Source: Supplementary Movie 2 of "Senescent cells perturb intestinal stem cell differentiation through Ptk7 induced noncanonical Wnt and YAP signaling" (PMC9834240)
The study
The authors grow mouse intestinal organoids from crypts of the small intestine (jejunum), expose them to medium from senescent fibroblasts or to purified Wnt proteins, and test how secreted factors affect stem cell behaviour and signalling, including calcium.

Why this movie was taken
It is the recording before treatment, to be compared with a later recording after the Wnt5a protein is added. The organoid is live and has had no stimulus. Lgr5-CreERT2, switched on with 4-OHT, turns on two markers in Lgr5+ intestinal stem cells and their progeny: the calcium sensor GCaMP6f (green, brighter when cytosolic calcium rises) and tdTomato (red, a marker that does not report calcium). Single panel, spinning disc confocal; the methods describe z stacks (2 µm steps) turned into mean intensity projections. The printed clock, read as min:s, runs from 00:00 to 09:48 over 50 frames, so about 12 s per frame (the methods say every 10 s). Scale bar 40 µm.

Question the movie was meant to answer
What does cytosolic calcium do in the cells of an organoid that has not been stimulated?

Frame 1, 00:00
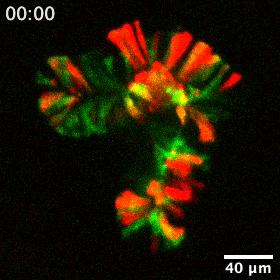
This intestinal organoid is a closed, single-layered epithelium, with apical surfaces facing an inner lumen and basal surfaces facing outward. In crypt-like buds, Lgr5+ stem cells normally sit between Paneth cells, which supply Wnt and Notch signals, while their progeny move away and differentiate. Cytosolic calcium is kept low by pumps and can rise through release from the ER or entry across the plasma membrane. The recording asks how often this happens without a stimulus, giving a baseline for the later Wnt5a addition.

The epithelium looks intact and folded into three lobes, probably crypt buds. Labelled columnar cells taper from broad basal ends toward the interior, singly or in small groups. Dark gaps between them are probably unrecombined epithelial cells, some perhaps Paneth cells. The two markers overlap only partly: some cells carry mainly tdTomato, others mainly GCaMP6f, suggesting that the two reporters recombined independently or differ in expression. Since progeny inherit the labels, a marked cell need not still be a stem cell.

GCaMP6f is dim in much of the left bud but strong in a few cells near the centre of the upper lobe and in parts of the lower lobe. These cells may have raised calcium, or simply more sensor or more overlapping cells in the projection; only change over time can separate these.

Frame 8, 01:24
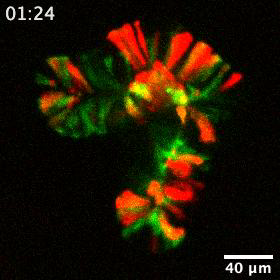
Cytosolic calcium stays at a steady resting level throughout the labelled epithelium over these 84 seconds. No cell shows a clear GCaMP6f rise and fall, and no signal spreads from one cell to its neighbours. The cells probably hold this level because SERCA and plasma-membrane pumps balance a small leak from the ER and from outside, with too little IP3 being made to open the ER release channels.

The strongly GCaMP6f-positive cells at the centre of the upper lobe and in the lower lobe keep nearly the same brightness, as do the dim cells of the left bud. This makes it less likely that the bright cells were caught in a brief spike at the start and favours more sensor or overlapping cells, although sustained high calcium would look the same. The brightest of them already sit at the top of the recorded range, so a further rise in their centres would not show. Elsewhere, spikes lasting only a few seconds could fall between frames, and small ones could be diluted in the projection. The columnar cells also keep their shape and neighbours.

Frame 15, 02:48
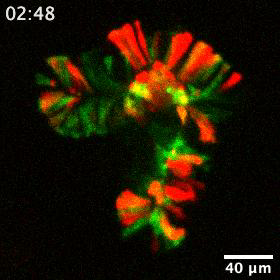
One cell in the centre of the upper lobe now makes the first clear calcium pulse, while the rest of the labelled epithelium stays at rest. At 02:24 GCaMP6f rises about 1.6-fold in a small area along the inner edge of the strongly GCaMP6f-positive group that faces the left bud. Most of the rise is gone by 02:36, so the pulse lasted under about 24 s. The tdTomato outlines do not jump with it, which makes a focus shift unlikely. Opening of IP3-gated ER channels is the probable source, with SERCA and plasma-membrane pumps clearing the calcium afterwards, but nothing here reports the channel.

The pulse stays in its own cell, and no wave crosses to neighbours. It shows that an unstimulated cell can fire alone, and it argues against regular, tissue-wide oscillations with periods of tens of seconds to about two minutes, such as IP3-driven release can produce in other epithelia. The dim left bud and the bright groups otherwise keep their levels. The columnar cells keep their arrangement, with only slight shifts in outline.

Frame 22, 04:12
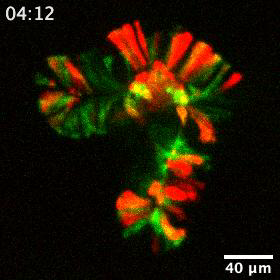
The strongly GCaMP6f-positive group that faces the left bud fires a brief calcium pulse at 03:00, again confined to one place. GCaMP6f rises about 1.65-fold along the margin of the group while tdTomato there does not change, and it is back near its earlier level by 03:12. The rise shows as a crescent because the centre of the group is already at the top of the recorded range. These bright cells are therefore not locked at a fixed calcium level, even though their steady glow hides most of what they do. A GCaMP6f-rich cell near the tip of the lower lobe also rises by about a fifth at 03:12 and perhaps again at 04:12, too little to be sure of.

No wave spreads, and most labelled cells stay at rest. Purified GCaMP6f binds calcium cooperatively, with half-saturation near 90 nM at 37 °C (PMC5138832), close to typical resting levels of about 100 nM. Small differences in resting calcium could therefore add to unequal sensor content in making some cells bright. The epithelium keeps its lobed form, with no visible cell extrusion or widespread calcium overload, which fits healthy tissue.

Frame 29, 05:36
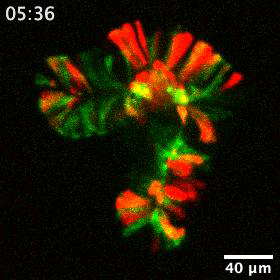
Two neighbouring cells in the left bud now each raise their calcium briefly, 36 s apart. At 04:48 the inner end of a GCaMP6f-positive, tdTomato-negative cell, in the wall opposite the elongated tdTomato-positive cell, brightens about 1.6-fold. At 05:24 the next cell along, roughly 10 µm away toward the bud tip, does the same. Each is bright in a single frame, so each pulse lasted under about 24 s. These dim cells therefore carry working sensor and release or admit calcium without a stimulus. Ordinary intercellular waves would cross 10 µm in seconds, so these are more simply two separate events than one slow wave, though a link cannot be excluded.

The rest of the epithelium stays at rest, and the bright groups hold their level. Neither GCaMP6f nor tdTomato fades noticeably, so sensor bleaching is unlikely to be hiding large transients. Light stress can set off calcium signals in other cells; signals as sparse as these do not suggest it, but the movie cannot exclude it as a trigger.

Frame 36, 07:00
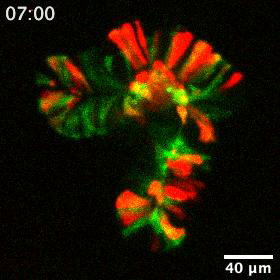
Spontaneous calcium pulses now come closer together, in all three lobes, each confined to a small part of the epithelium. At 06:12 GCaMP6f more than doubles at the inner end of the elongated tdTomato-positive cell in the left bud, or in a cell overlapping it, and is gone by 06:24. At 06:36 a spot among the strongly tdTomato-positive cells of the lower lobe brightens about 1.7-fold for one frame. In the same frame the cell at the inner edge of the upper-lobe group, the site that fired at 02:24, rises about 1.3-fold. At 06:48 the weaker GCaMP6f-positive cell beside it rises about 1.4-fold and falls again by 07:00. None of these rises is matched by tdTomato.

The two upper-lobe cells fire one frame apart and lie about 10 µm from each other, so a signal may have passed between them, perhaps through gap junctions or released ATP, but two independent pulses would look the same. The repeat at one site after just over four minutes suggests that some cells fire repeatedly and slowly. The bright group facing the left bud dims slightly over this minute, but its tdTomato falls a little too, which points to slight movement rather than falling calcium.

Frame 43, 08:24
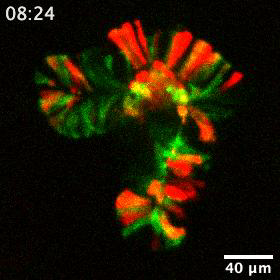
The labelled cells return to a quiet stretch: from 07:12 to 08:24 no cell repeats a calcium rise as strong as the earlier pulses, and no wave crosses the epithelium. Slight brightenings around 07:24 and 08:12 stay close to the flicker between frames. In the centre of the upper lobe, the GCaMP6f-rich group facing the left bud does not go on dimming, and the weaker cell beside it, which fired at 06:48, makes no second clear pulse. The cells that fired have thus cleared their calcium and kept it low for more than a minute, which fits isolated pulses with long and irregular gaps rather than a fast oscillator.

The small tapered cell next to the opposite bright group loses some tdTomato signal and changes outline slightly. Because tdTomato does not report calcium, this points to slight tissue movement or a focus shift, the same kind of effect that could have produced the group's slow dimming. The columnar cells keep their neighbours.

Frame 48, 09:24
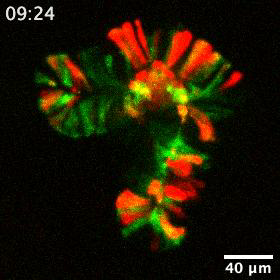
At least four cells near the tip of the left bud raise their calcium together at 09:24, the first multicellular signal in this unstimulated organoid. GCaMP6f rises about 2.6-fold in a cell beside the elongated tdTomato-positive cell and in a small tdTomato-positive profile nearby. It rises about 1.6-fold in a cell across the narrow interior and in the neighbouring cell that fired at 04:48. All are near rest at 09:12, and the tdTomato outlines barely move, so a focus shift is an unlikely explanation.

The rise within 12 s fits opening of calcium channels, probably IP3-gated release from the ER, though entry from outside is possible. In the two main cells the inner, apical end brightens by about two- to threefold or more, while the basal end hardly changes. In pancreatic acinar cells, IP3 receptors are concentrated in the apical ER (PMC2887489); a similar arrangement could explain this, but one frame cannot show where the signal began. The cells may share a trigger, such as ATP in the lumen or gap-junction coupling, but they brighten within one frame interval, so no spread can be traced. Earlier pulses involved one or two cells; most of the epithelium again stays quiet. Decay is not yet visible.

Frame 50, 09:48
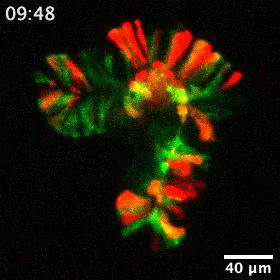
The cells near the tip of the left bud clear their calcium, ending the shared pulse. GCaMP6f falls sharply by 09:36 in the cell beside the elongated tdTomato-positive cell, in its partner across the interior and in the small tdTomato-positive profile, with little further change by 09:48. The tdTomato outlines hold still, so this is a true fall in calcium. GCaMP6f releases calcium within about a second, so the decay mainly reflects the cells' own removal, probably by SERCA and plasma-membrane pumps. With only one clearly bright frame, the pulse lasted under about 24 s, like the single-cell pulses before it, and similar pulses elsewhere could have been missed. The matched timing still favours a shared trigger, though no spread is resolved.

By 09:48 a cell in the lower lobe, at the inner ends of the strongly tdTomato-positive cells, brightens about 1.5-fold into a compact spot. This is probably a new release, but the recording ends before any decay. Unstimulated cells are therefore mostly quiet, with brief, local pulses that recur at scattered places and at irregular times.

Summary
The intestinal organoid is a closed epithelium whose Lgr5+ stem cells and their progeny carry GCaMP6f, tdTomato or both. Resting cytosolic calcium is normally set by a small leak into the cytosol balanced by SERCA and plasma-membrane pumps. Until 02:12 no labelled cell showed a clear transient. Brief pulses then appeared one or two cells at a time: in the upper lobe at 02:24, 03:00, 06:36 and 06:48, in the left bud at 04:48, 05:24 and 06:12, and in the lower lobe at 06:36. GCaMP6f rose about 1.3- to 2.3-fold and was mostly back down one frame later, while tdTomato did not follow. After a quiet stretch, at least four cells near the left bud tip fired together at 09:24 and recovered by 09:36. At 09:48 a compact spot brightened in the lower lobe, with no decay recorded. Release from the ER through IP3 receptors is a likely but untested source. No spreading wave was resolved, and the epithelium kept its lobes and columnar cells throughout.

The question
Without stimulus, calcium stays near rest in most cells most of the time, interrupted by brief pulses under about 24 s long: about twelve clear cell pulses at eight time points, plus one unfinished at the end. The movie answers the question for larger pulses only. With this analysis, rises that doubled the signal were nearly always detectable but 1.5-fold rises only about half the time, so the count is a minimum. Pulses between frames, pulses in the brightest cells, whose signal is at the top of the recorded range, and all unlabelled cells are missed. One organoid and ten minutes cannot give a reliable event rate. This movie alone says nothing about the response to Wnt5a. The companion recording 50 min after Wnt5a has more pulses by the same criterion (20 against 5 in the first six and a half minutes) and a large multicellular signal, but its sensor signal is also brighter, and it is again one organoid.

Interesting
First, cells on both sides of the left bud's interior brightened in the same frame at 09:24, whereas earlier pulses involved one or two cells. This could mean a shared trigger, such as ATP released into the lumen, or coupling through gap junctions. I am fairly confident of the timing, but not of the cause. Single-plane imaging at several frames per second, with apyrase or a gap-junction blocker, would test it.

Second, in two of these cells the inner, apical end brightened strongly while the basal end hardly changed, suggesting local apical release. The pattern is clear, but confidence in its cause is moderate, because cells overlap and taper there and the start was not caught. Fast imaging with a membrane marker, with and without IP3-receptor or calcium-entry block, would help.

Third, some sites fired twice: the inner edge of the upper-lobe group at 02:24 and 06:36, and a left-bud cell at 04:48 and 09:24. Intervals of over four minutes suggest slow, irregular firing by certain cells, though two pulses per site could be chance. Longer recordings, followed by staining for Lgr5, lysozyme and other cell-type markers, would show whether particular cell types fire repeatedly.

